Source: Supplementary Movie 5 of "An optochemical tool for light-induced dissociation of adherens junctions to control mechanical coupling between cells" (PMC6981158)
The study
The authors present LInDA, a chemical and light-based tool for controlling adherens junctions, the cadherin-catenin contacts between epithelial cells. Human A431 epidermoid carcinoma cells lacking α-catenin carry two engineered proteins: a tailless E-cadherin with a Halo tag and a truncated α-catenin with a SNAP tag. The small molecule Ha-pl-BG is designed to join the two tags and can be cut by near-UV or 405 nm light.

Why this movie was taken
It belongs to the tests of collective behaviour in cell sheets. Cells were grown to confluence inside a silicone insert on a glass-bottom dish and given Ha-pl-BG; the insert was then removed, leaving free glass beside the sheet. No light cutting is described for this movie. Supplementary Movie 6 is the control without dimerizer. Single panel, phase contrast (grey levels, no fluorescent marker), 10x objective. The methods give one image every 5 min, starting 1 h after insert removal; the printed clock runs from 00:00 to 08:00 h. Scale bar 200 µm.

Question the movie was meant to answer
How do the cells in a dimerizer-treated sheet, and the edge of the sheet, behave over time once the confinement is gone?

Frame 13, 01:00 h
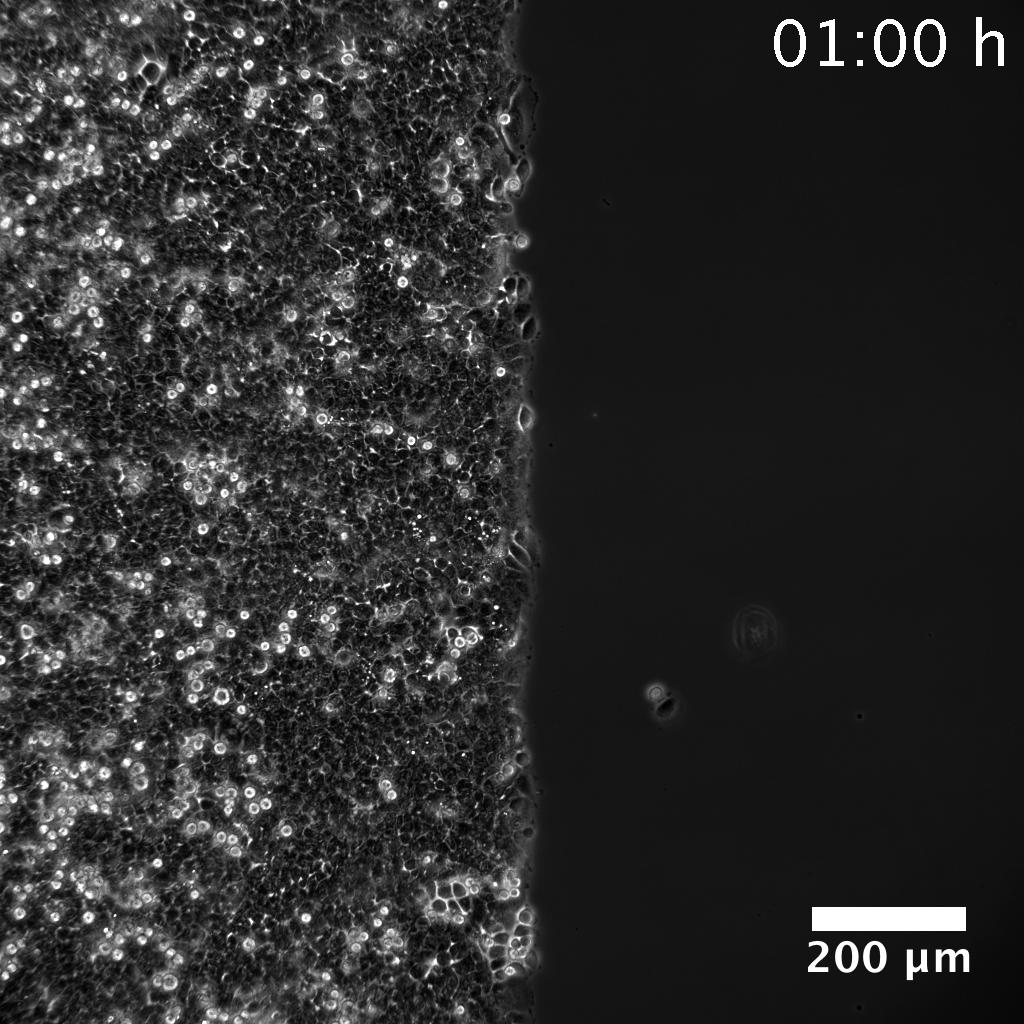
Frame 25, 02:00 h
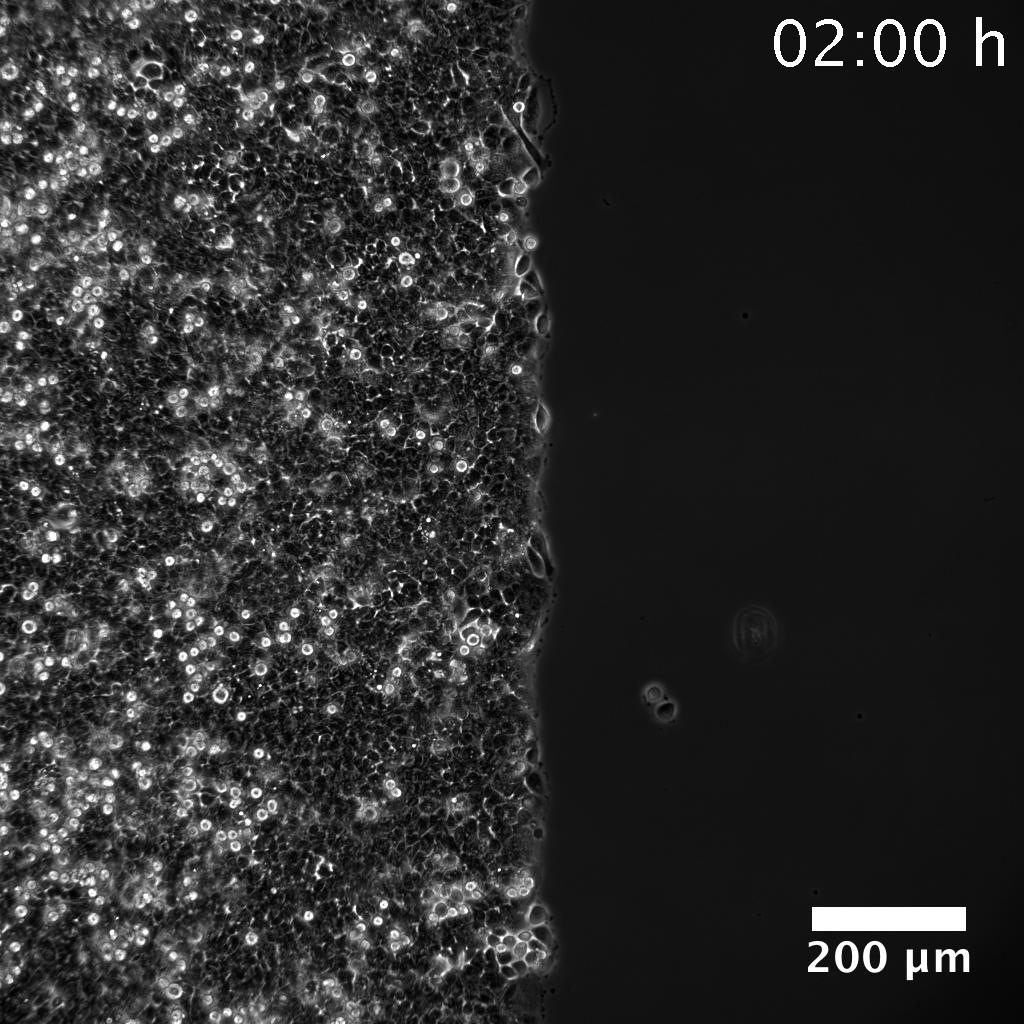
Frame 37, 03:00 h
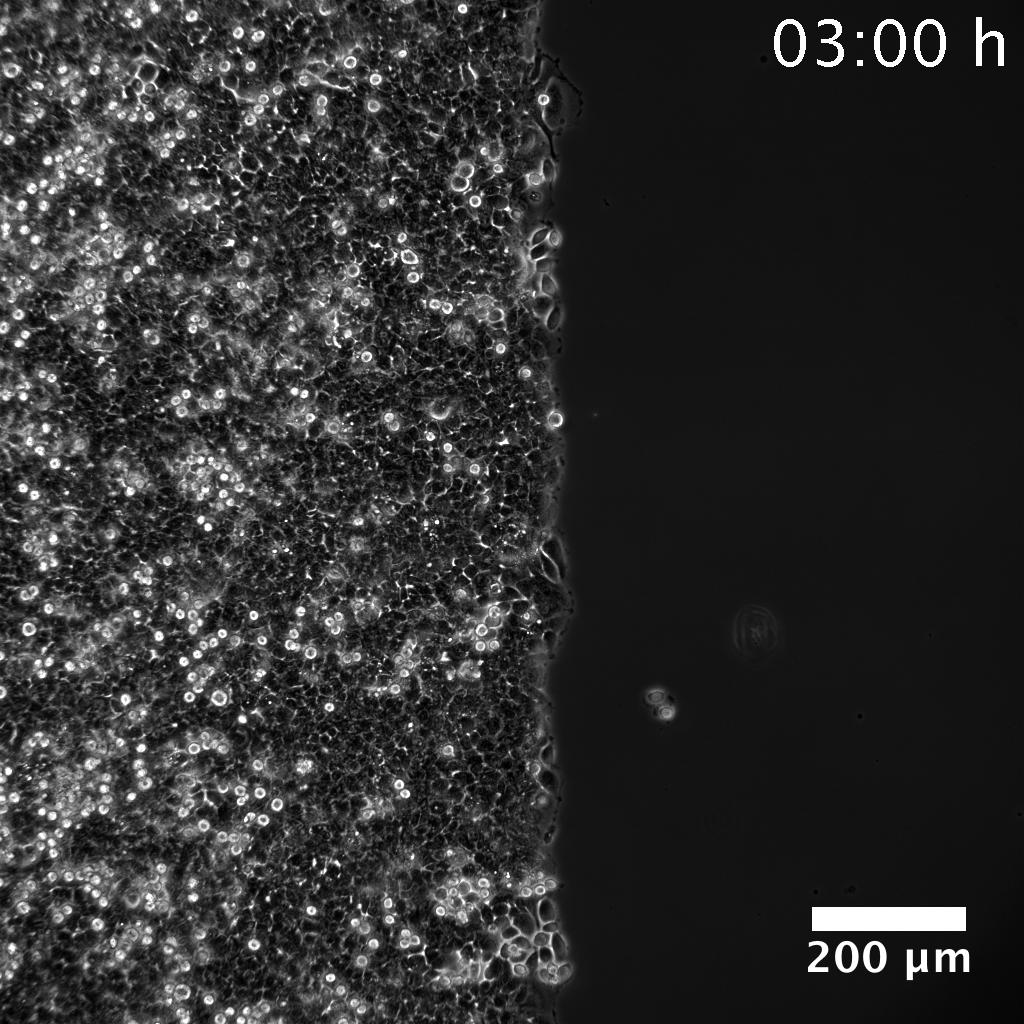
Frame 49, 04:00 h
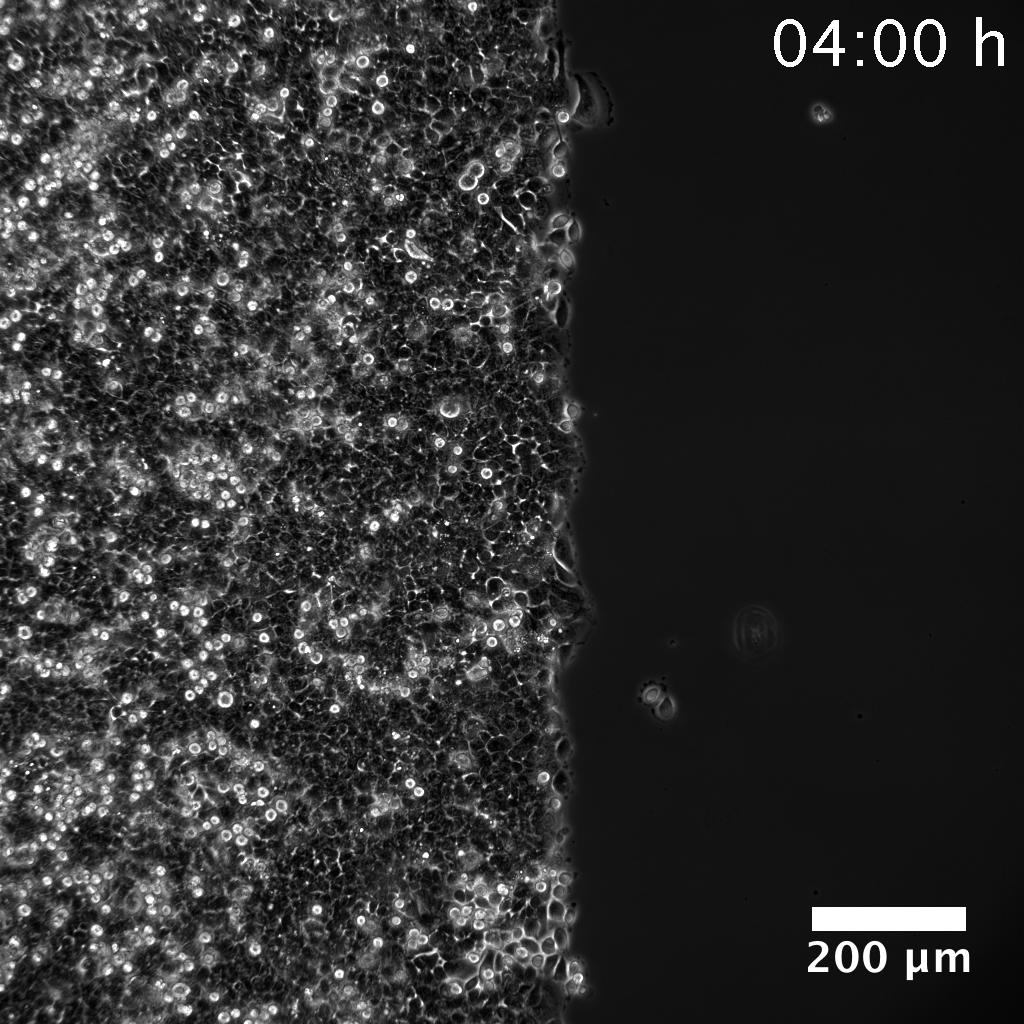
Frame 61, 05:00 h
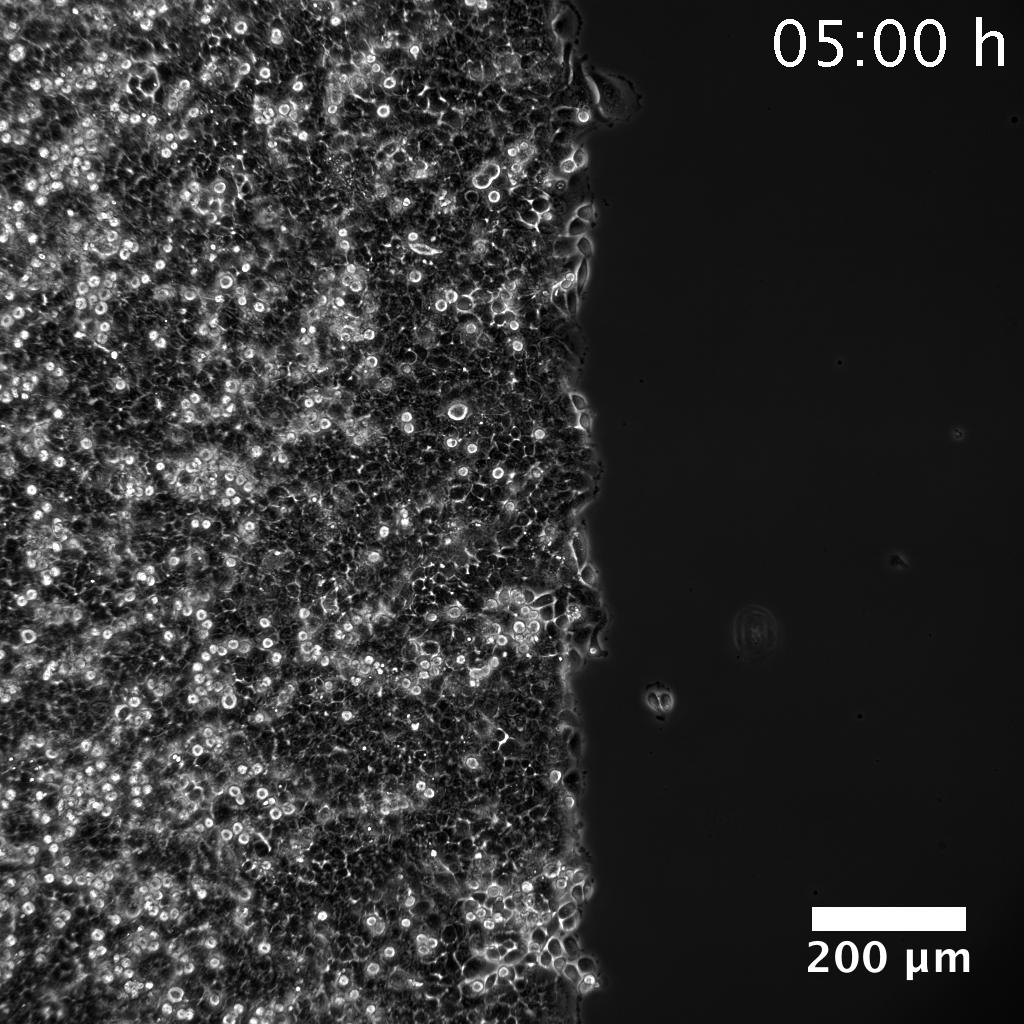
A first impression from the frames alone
Rounded cells and bright granules spread from a small focus into a curved arc around a smoother patch of sheet. Seen: at about 01:45-02:00 h this area holds a few bright rounded cells and granule clusters. By 03:25 h more have appeared side by side, and by 04:00 h they form a U-shaped line bounding a darker, smoother patch. From about 05:00 h the arc blurs into a broader bright band. Random mitosis or settling debris would be expected to scatter, not line up. Known from other epithelia: compressed or dying cells are extruded, and one death can alter survival or tension in its neighbours. Inference: the arc may mark a mechanical boundary between cells carried outward and cells staying put, where compression or shear ejects cells, or a locally spreading wave of death. In a sheet whose cadherin-actin link is chemically imposed, this could show where the junctions carry or fail under load. Loose cells collected in a surface furrow are the main alternative.

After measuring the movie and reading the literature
Loose-cell arc seen; spreading not shown
In a moving sheet of skin-cancer cells, a curved band of bright rounded cells and debris builds up: 8 of its 21 counted bodies were there before the reported start and 13 came later, but no spreading order was detected, so a chance grouping of loose cells is the likeliest explanation.

Cell identity, death and height could not be tested: this is phase contrast alone. Supplementary Figures 5 and 6 were not viewed as images.

A confluent A431 sheet carries rounded cells on its surface. The first reader saw some of them, behind a bulge of the edge, spread from one focus into an arc, and suspected a mechanical boundary or a wave of death.

The arc can be seen. By frames 44-53 a U-shaped band of round cells and granules, about 230 µm long, bounds a darker patch. It is not drift. Followed with the tissue, its bright fraction rises from 0.044 to 0.125 between frames 6 and 47 while the patch stays near 0.03. It is the strongest band-shaped gain in its interval, though an equal gain occurs later in the same movie and larger ones in the untreated control.

Spreading was not shown. Several points of the U exist at frame 6. Of 21 long-lived bodies at frame 50, 8 predate frame 22 and 13 do not, so the arc does fill in; other windows together have 44 of 79 older bodies. Births lean outward from one presumed focus, but not significantly (n=24, rho 0.34, p 0.11), and segments brighten out of sequence. Twelve births in a tight box exceed the mean of 7.1±2.2 but not the maximum, 13.

Contagion was not detected. The 461 births in Movie 5 favour neither existing bodies nor each other; Movie 6's 598 show no significant clustering. Ring-like arrangements are no commoner than after shuffling. The local test finds 15 extra events in one focus but usually misses six, and my birth rule under-counts tight clusters, so a handful of linked losses remains possible.

The mechanical reading lacks support at sheet scale: births are unrelated to divergence, shear or speed, and tissue under the arc expanded about 5% against 7% nearby. Arc births lean to low divergence and higher speed, which is weak among nine tests. Fifteen tracked bodies mostly follow local flow, but collection in a furrow was not directly tested.

The paper supplies a likely source: cells dividing at confluence remain on top as spheres, and Fig. 3c shows rows and clusters of them around smooth patches. I infer that the granules come from fragmenting cells.

Conclusion: one real grouping, most likely chance, of a described population; cause untested. A caspase reporter and z-stacks would be needed to revive the death or extrusion reading.

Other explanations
1. Local spreading wave of death or extrusion (about 9%). For: local granule gain, 2 SD birth excess, rho 0.34. Against: no significant order, no space-time clustering. The scan finds 15 extra bodies in one focus (power 1.0), 10 with power 0.6, 6 with 0.22; the global Knox test misses a single 12-body focus. A small wave is not excluded.
2. Mechanical boundary (about 10%). For: the patch looks slower and shear patches lie near the arc; arc births (n=24) lean to low divergence (0.0017 versus 0.0033±0.0009, upper-tail p 0.95), higher speed (p 0.067) and higher shear (p 0.14), none significant over nine tests. Against: 461 births across the sheet show no relation to divergence, shear or speed (p 0.31, 0.13, 0.33); arc tissue expanded 1.05x in f28-47 against 1.07x nearby, so it was not compressed in absolute terms. Stress was not measured in this movie.
3. Loose cells or debris collected in a furrow (about 9%). For: loose cells are known in these cultures; two bodies differ from local flow by about 0.4-0.5 px/frame. Against: 15 tracked bodies follow local flow (x correlation 0.87, mean residual 0.14 px/frame), but flow is partly measured from those bodies. Convergence and height untested.
4. Mitosis, focus, drift or illumination (about 2%): lifetimes of hours, no drift, gain above the sheet's.

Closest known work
PMC6981158 (opened, source; nearest): same loose spherical cells on the sheet. Left over: the description of one arc, with no demonstrated cause.
PMC10112887 (opened, passages): model linking extrusion to orientational defects and stress concentration, citing experiments (Saw et al. 2017). Differs: here births showed no relation to in-plane shear or divergence; defects and out-of-plane stress were not measured.
PMC12571905 (not opened, search abstract): crowding triggers live extrusion; here no absolute compression at the arc.
PMC8590049 (not opened, search abstract): stressed cells protect neighbours through FGF2; not testable here.
PMC7810754 (not opened, search abstract): actin in neighbours during single apoptotic extrusions.

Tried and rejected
Drift, saturation, global brightening. Onset by distance (19) and along the arc (38): no significant order. Knox, neighbour and pair tests: nothing significant in Movie 5 (19) or Movies 6 and 7 (20); Movie 6 short-range Knox leans to clustering (69 versus 59.6, p 0.11). Injected foci: Knox misses one 12-body focus (p 0.53), finds six (p 0.0025) (27), so a local scan was calibrated (34). Ring-site test against shuffled positions (28). Births versus divergence, shear, speed (27). Tissue area (32). A check gave no output and is not used. Caveats: the detector also fires on bright non-round spots; control halos raise its background; counts rise in Movie 5 (278 to 541) and Movie 6 (384 to 527), so no dimerizer effect is drawn. Not done: convergence of bodies, Supplementary Figures as images, arc search in other movies.

